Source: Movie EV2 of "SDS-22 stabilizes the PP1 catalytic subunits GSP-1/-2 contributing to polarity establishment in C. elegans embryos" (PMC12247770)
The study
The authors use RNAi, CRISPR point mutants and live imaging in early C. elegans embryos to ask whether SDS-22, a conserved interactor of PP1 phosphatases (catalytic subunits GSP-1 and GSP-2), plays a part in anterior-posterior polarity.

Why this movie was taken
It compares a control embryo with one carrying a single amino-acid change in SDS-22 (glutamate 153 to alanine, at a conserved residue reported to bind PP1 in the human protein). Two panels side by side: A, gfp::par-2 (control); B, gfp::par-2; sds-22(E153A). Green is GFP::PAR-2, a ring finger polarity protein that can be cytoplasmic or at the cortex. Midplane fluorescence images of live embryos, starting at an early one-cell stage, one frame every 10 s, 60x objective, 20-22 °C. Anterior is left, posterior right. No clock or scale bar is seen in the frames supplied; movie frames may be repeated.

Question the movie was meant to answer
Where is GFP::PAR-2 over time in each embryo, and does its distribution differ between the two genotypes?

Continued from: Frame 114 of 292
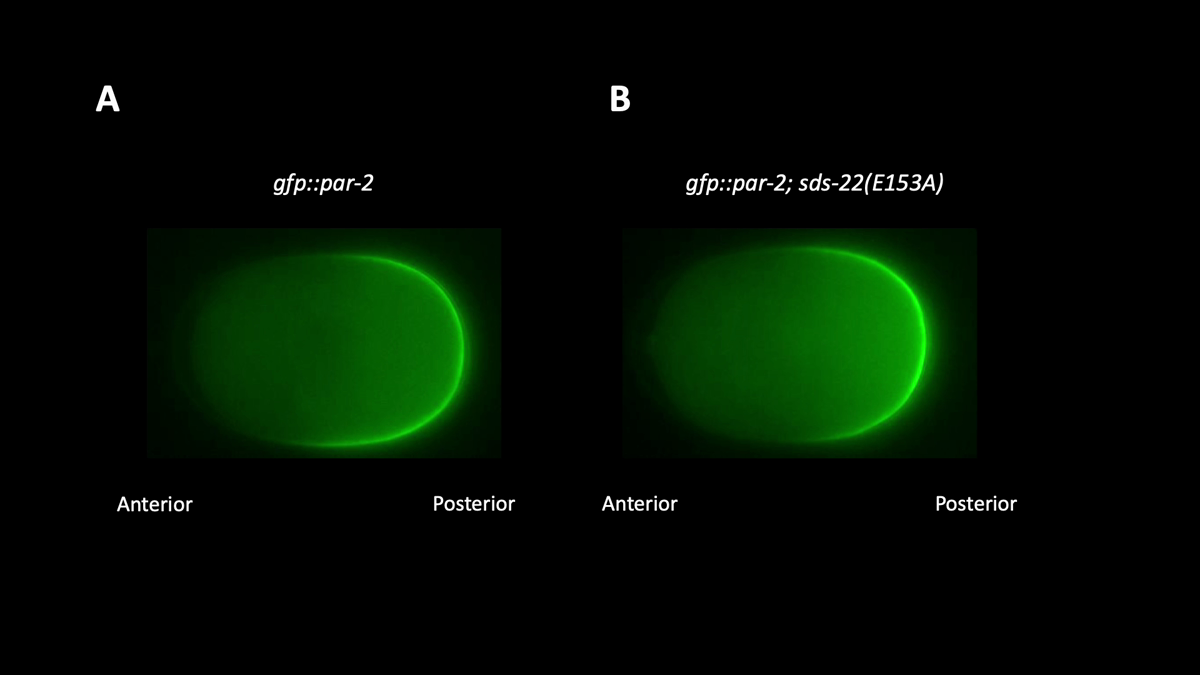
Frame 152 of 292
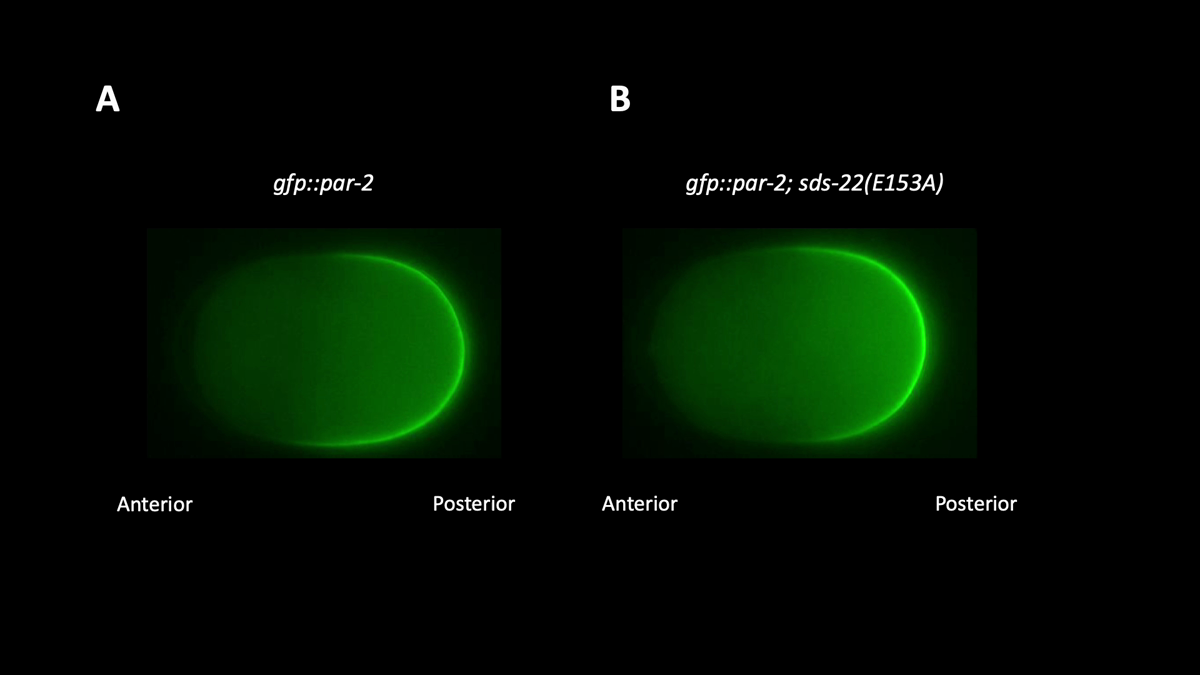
The control zygote probably follows the mutant into mitosis. The faint dark patch near its centre, presumably the joined pronuclei, fades early in the interval, roughly half a minute after the mutant's, as expected if nuclear envelope breakdown lets cytoplasmic GFP::PAR-2 in. The two embryos are therefore close in stage, with the mutant slightly ahead, though the control's patch was faint enough that a focus shift could also hide it.

Neither embryo has begun to cleave: both outlines stay smooth, with no furrow. The spindles are probably assembling or already moving, but they are unlabelled.

GFP::PAR-2 keeps its posterior domain in both, little changed by mitotic entry. The control's domain covers just over two fifths of the outline, reaching further forward along one flank than the other. The mutant's covers about 36%, brighter at the pole but weaker along the flank where the control's reaches furthest. PAR-2 binding and removal therefore probably remain balanced despite E153A; expression, tilt or focus could explain the difference in shape.

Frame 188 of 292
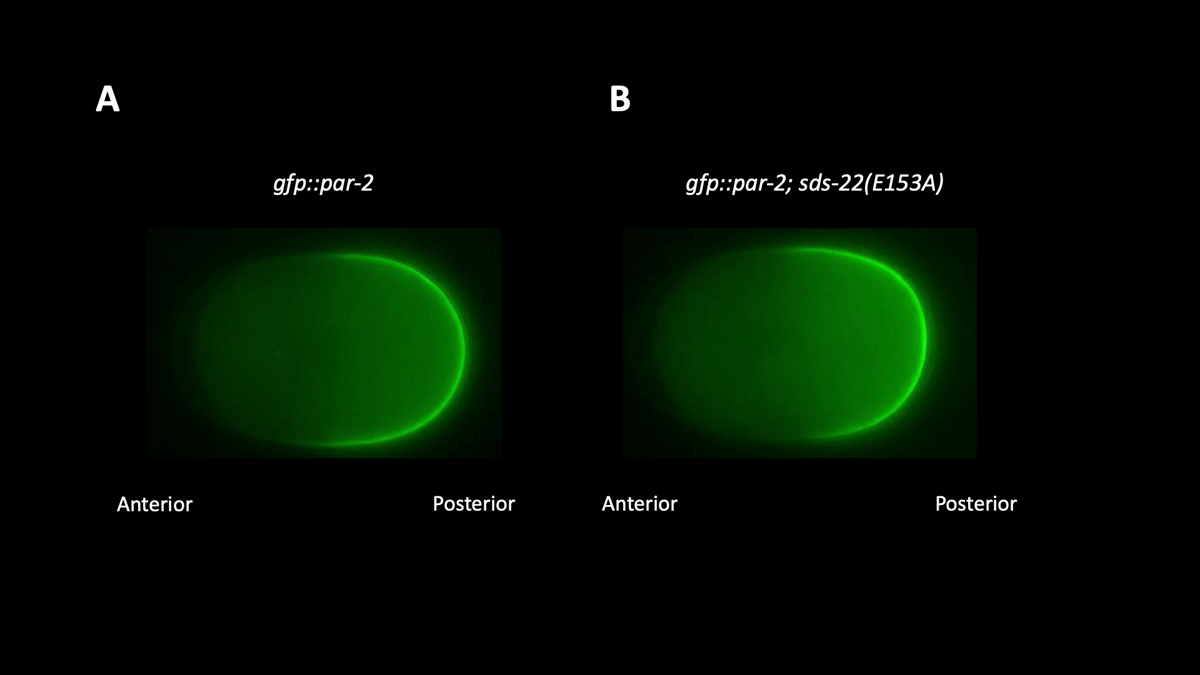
The mutant zygote is probably approaching or entering anaphase, with spindle forces now slightly deforming its posterior cortex. Its smoothly rounded posterior end first becomes lopsided, one flank straightening and then the other, before the pole ends blunter; the displacement is small, under 1% of the embryo's length. In other work, cortical dynein pulls on astral microtubules harder at the posterior, displacing the spindle and rocking it from side to side. The shifting deformation fits such rocking, but the spindle is unlabelled, and cortical contraction before cleavage could also contribute. The control's outline hardly changes, consistent with a small lag behind the mutant. No cleavage furrow has formed in either.

GFP::PAR-2 remains on the posterior cortex as it bends. The mutant's domain lengthens from about 36% to 41% of the outline, mostly as its flanks brighten while the pole dims by roughly a tenth, so its extent now nearly matches the control's. PAR-2 may be redistributing along the cortex, or boundary exclusion may be easing as mitosis advances. Despite E153A, the PAR-2 domain is intact as division approaches.

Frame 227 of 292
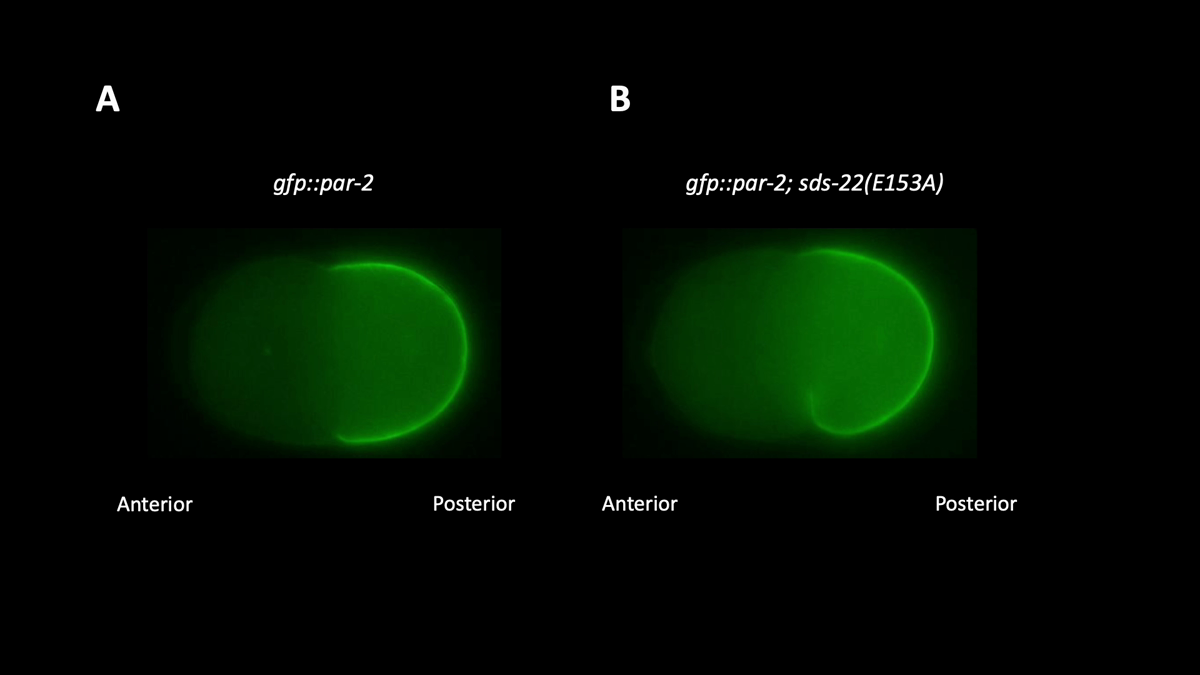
Both zygotes begin cytokinesis, the mutant slightly first. Its posterior pole bulges outward and one flank flattens, then a furrow cuts in quickly on that flank while the opposite side only notches. The control follows about 20 s later with shallow, more even notches. In other work, spindle signals activate RhoA to build the actomyosin ring, and ingression in this zygote is normally unilateral (PMC12013513), so the mutant's asymmetry need not come from E153A.

The furrow forms at the anterior edge of the GFP::PAR-2 domain in both, so the smaller posterior cell should inherit nearly all cortical PAR-2. The mutant's PAR-2 line curves inward with its furrow, probably because existing cortex is drawn in. The posterior interior now ends more sharply at the division plane, probably because PAR-2 cortex above and below focus stops there too.

The polar PAR-2 line dims in both embryos, by about a quarter in the control and a third in the mutant, and faster as furrowing starts. The posterior interior does not dim with it, so bleaching alone is unlikely; release into the cytoplasm, or flow of posterior cortex toward the furrow, could contribute. Because the control does it too, the fall is not specific to E153A.

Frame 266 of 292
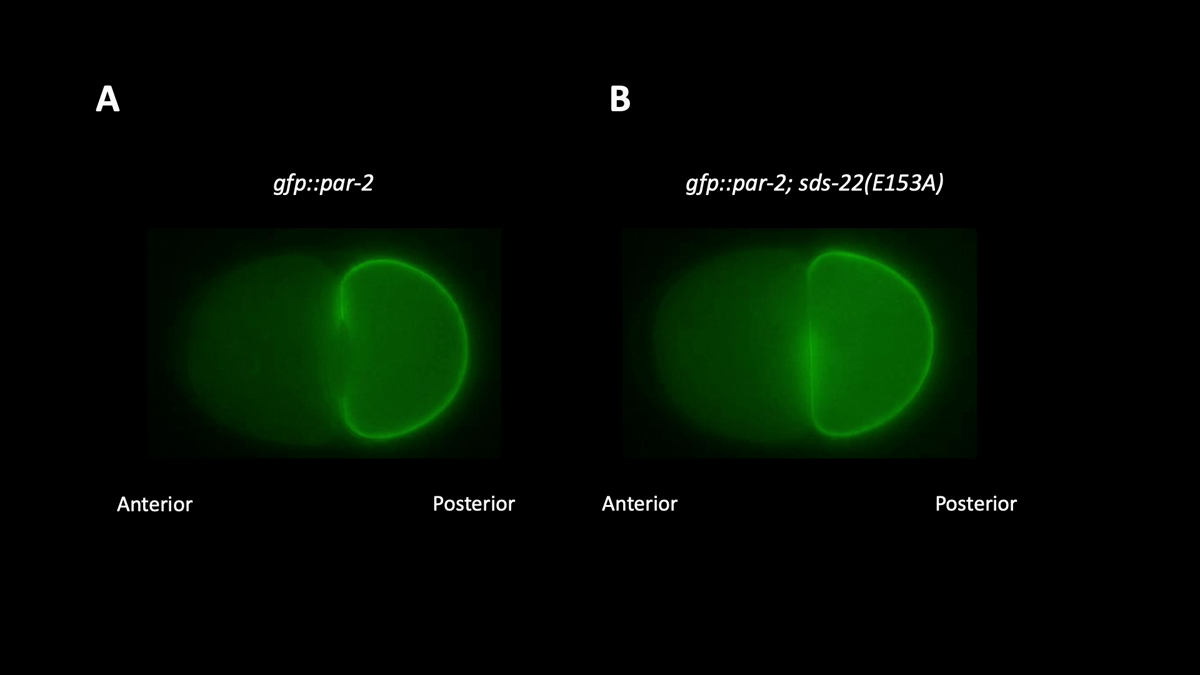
Both zygotes are dividing into a larger anterior cell, AB, and a smaller posterior cell, P1, with the mutant still ahead. Its furrow advances mainly from the flank where it started, and the opposite side folds in late, until a nearly straight partition spans the embryo; whether abscission is complete cannot be seen. The control's furrow first wrinkles the cortex on one flank, then cuts in quickly there while the other side lags, leaving the middle open. The control's cleavage is therefore one-sided too, supporting the view that this asymmetry does not come from E153A.

GFP::PAR-2 lines the ingressing membrane in both, probably drawn in with posterior cortex, and the AB outer cortex stays nearly free of it. At the partition, the AB and P1 membranes cannot be resolved.

The polar PAR-2 line keeps dimming in both embryos, by about a fifth each, while signal builds up along the ingressing furrow. The matching fall suggests a change that accompanies cleavage, such as posterior cortex being drawn toward the furrow, rather than reduced binding caused by E153A.

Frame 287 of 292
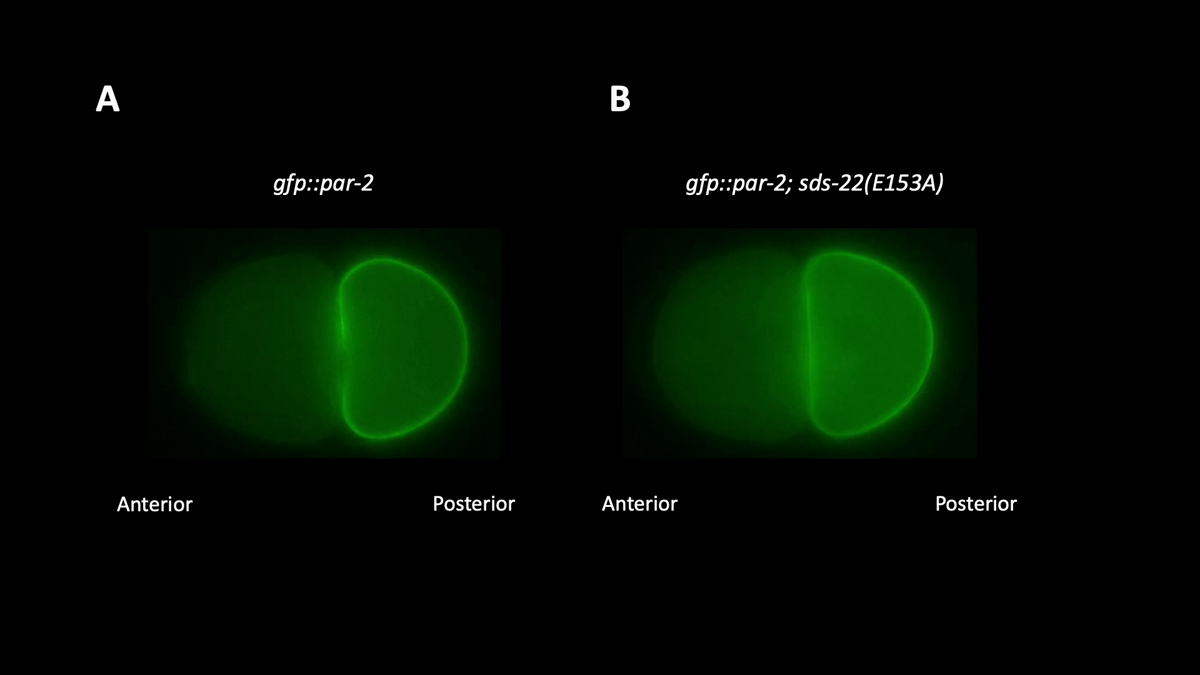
The control zygote now nearly completes cytokinesis, catching up with the mutant. Its leading furrow advances first, the opposite one follows, and the open middle narrows to a faint, slightly bowed gap. The control then freezes completely while the mutant still changes, so its recording has probably ended and this stillness does not mean that ingression has stopped. The contractile ring has probably closed most of the way around the spindle midzone; abscission itself is not visible. In the mutant, the partition was already in place and only settles, its end on one flank shifting slightly toward AB as its GFP::PAR-2 signal becomes more even along its length.

Both divisions place the partition just posterior to mid-length, at about 53-54%, giving a larger AB, whose outer cortex has little PAR-2, and a smaller P1 lined with it. GFP::PAR-2 also marks the new contact, probably inherited largely with P1's ingressing cortex. P1's interior remains brighter than AB's in both, though out-of-focus cortex may contribute.

E153A therefore leaves PAR-2 segregation and unequal division grossly intact. One embryo per genotype cannot tell whether the mutant's somewhat shorter domain before division is an effect of the mutation, nor does a single substitution show that SDS-22 is dispensable.

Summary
Anterior-posterior polarity divides the zygote cortex into two zones. In other work, PKC-3 excludes PAR-2 anteriorly (PMC3785961), and PP1 probably opposes that phosphorylation. Both embryos start already polarized, with posterior cortical GFP::PAR-2 and a pseudocleavage furrow (frame 1). The movie holds 67 distinct time points, each repeated about four times, so at one per 10 s it spans about 11 minutes. The control's last image is held from frame 279.

The mutant's furrow is gone by frame 40 (1.5 min) and the control's by frame 76 (3 min), yet PAR-2 stays posterior. Pronuclei, dark because they exclude PAR-2, lie side by side in both by about frame 58 (2 min). Their contrast disappears near frame 110 in the mutant and about half a minute later in the control (4 to 5 min), suggesting mitotic entry. The mutant's posterior cortex deforms slightly near frame 188 (7 min), probably under spindle forces. Furrows start near frame 212 in the mutant and 220 in the control (8 to 8.5 min). By the end, both embryos have a larger AB with little cortical PAR-2 and a smaller P1 lined with it, the partition lying at 53-54% of the length.

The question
In both genotypes, GFP::PAR-2 occupies the posterior cortex, with a diffuse cytoplasmic pool, and segregates to P1 (frames 1, 40, 188, 287). E153A causes no gross mislocalization. The profiles do differ in this pair: before mitosis the mutant's domain covers 35-40% of the outline, against about 50% in the control during pseudocleavage and 43-45% afterwards. The mutant's is brighter at the pole and fades along the flanks. By frame 188 the extents nearly match (about 41% and 43%).

This difference cannot be assigned to E153A. A control-RNAi embryo in the authors' other movie also narrows to 37-40% with a bright pole after pseudocleavage, so that phase lies within control variation. The smaller early domain is less easily explained this way, but there is one embryo per genotype, and stage, focus and display differ.

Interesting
1. The mutant's domain is shorter during pseudocleavage, while its pole is as bright as or brighter than the control's (frames 1 to 40). Lower PP1 activity could favour exclusion near the boundary, where PKC-3 acts, rather than block loading. Confidence is low. Measure cortical profiles in many embryos aligned by pronuclear meeting, and repeat with partially reduced PKC-3, which should lessen a defect caused by excess phosphorylation.

2. Polar PAR-2 falls by more than a third as each embryo cleaves (frames 188 to 266), without a matching loss in the posterior interior. The control-RNAi embryo shows it too, so it is probably a normal feature of cleavage. Cortical flow toward the furrow or release from the membrane could cause it; tracking PAR-2 particles at the cortical surface would separate them.

3. PAR-2 marks the AB-P1 contact, in the control more brightly than P1's outer cortex. It may be carried in by the furrow, or two apposed membranes may both contribute. Inheritance by P1 is moderately likely. Photobleach or photoconvert PAR-2 next to the furrow before ingression, and resolve the two membranes with a membrane marker.

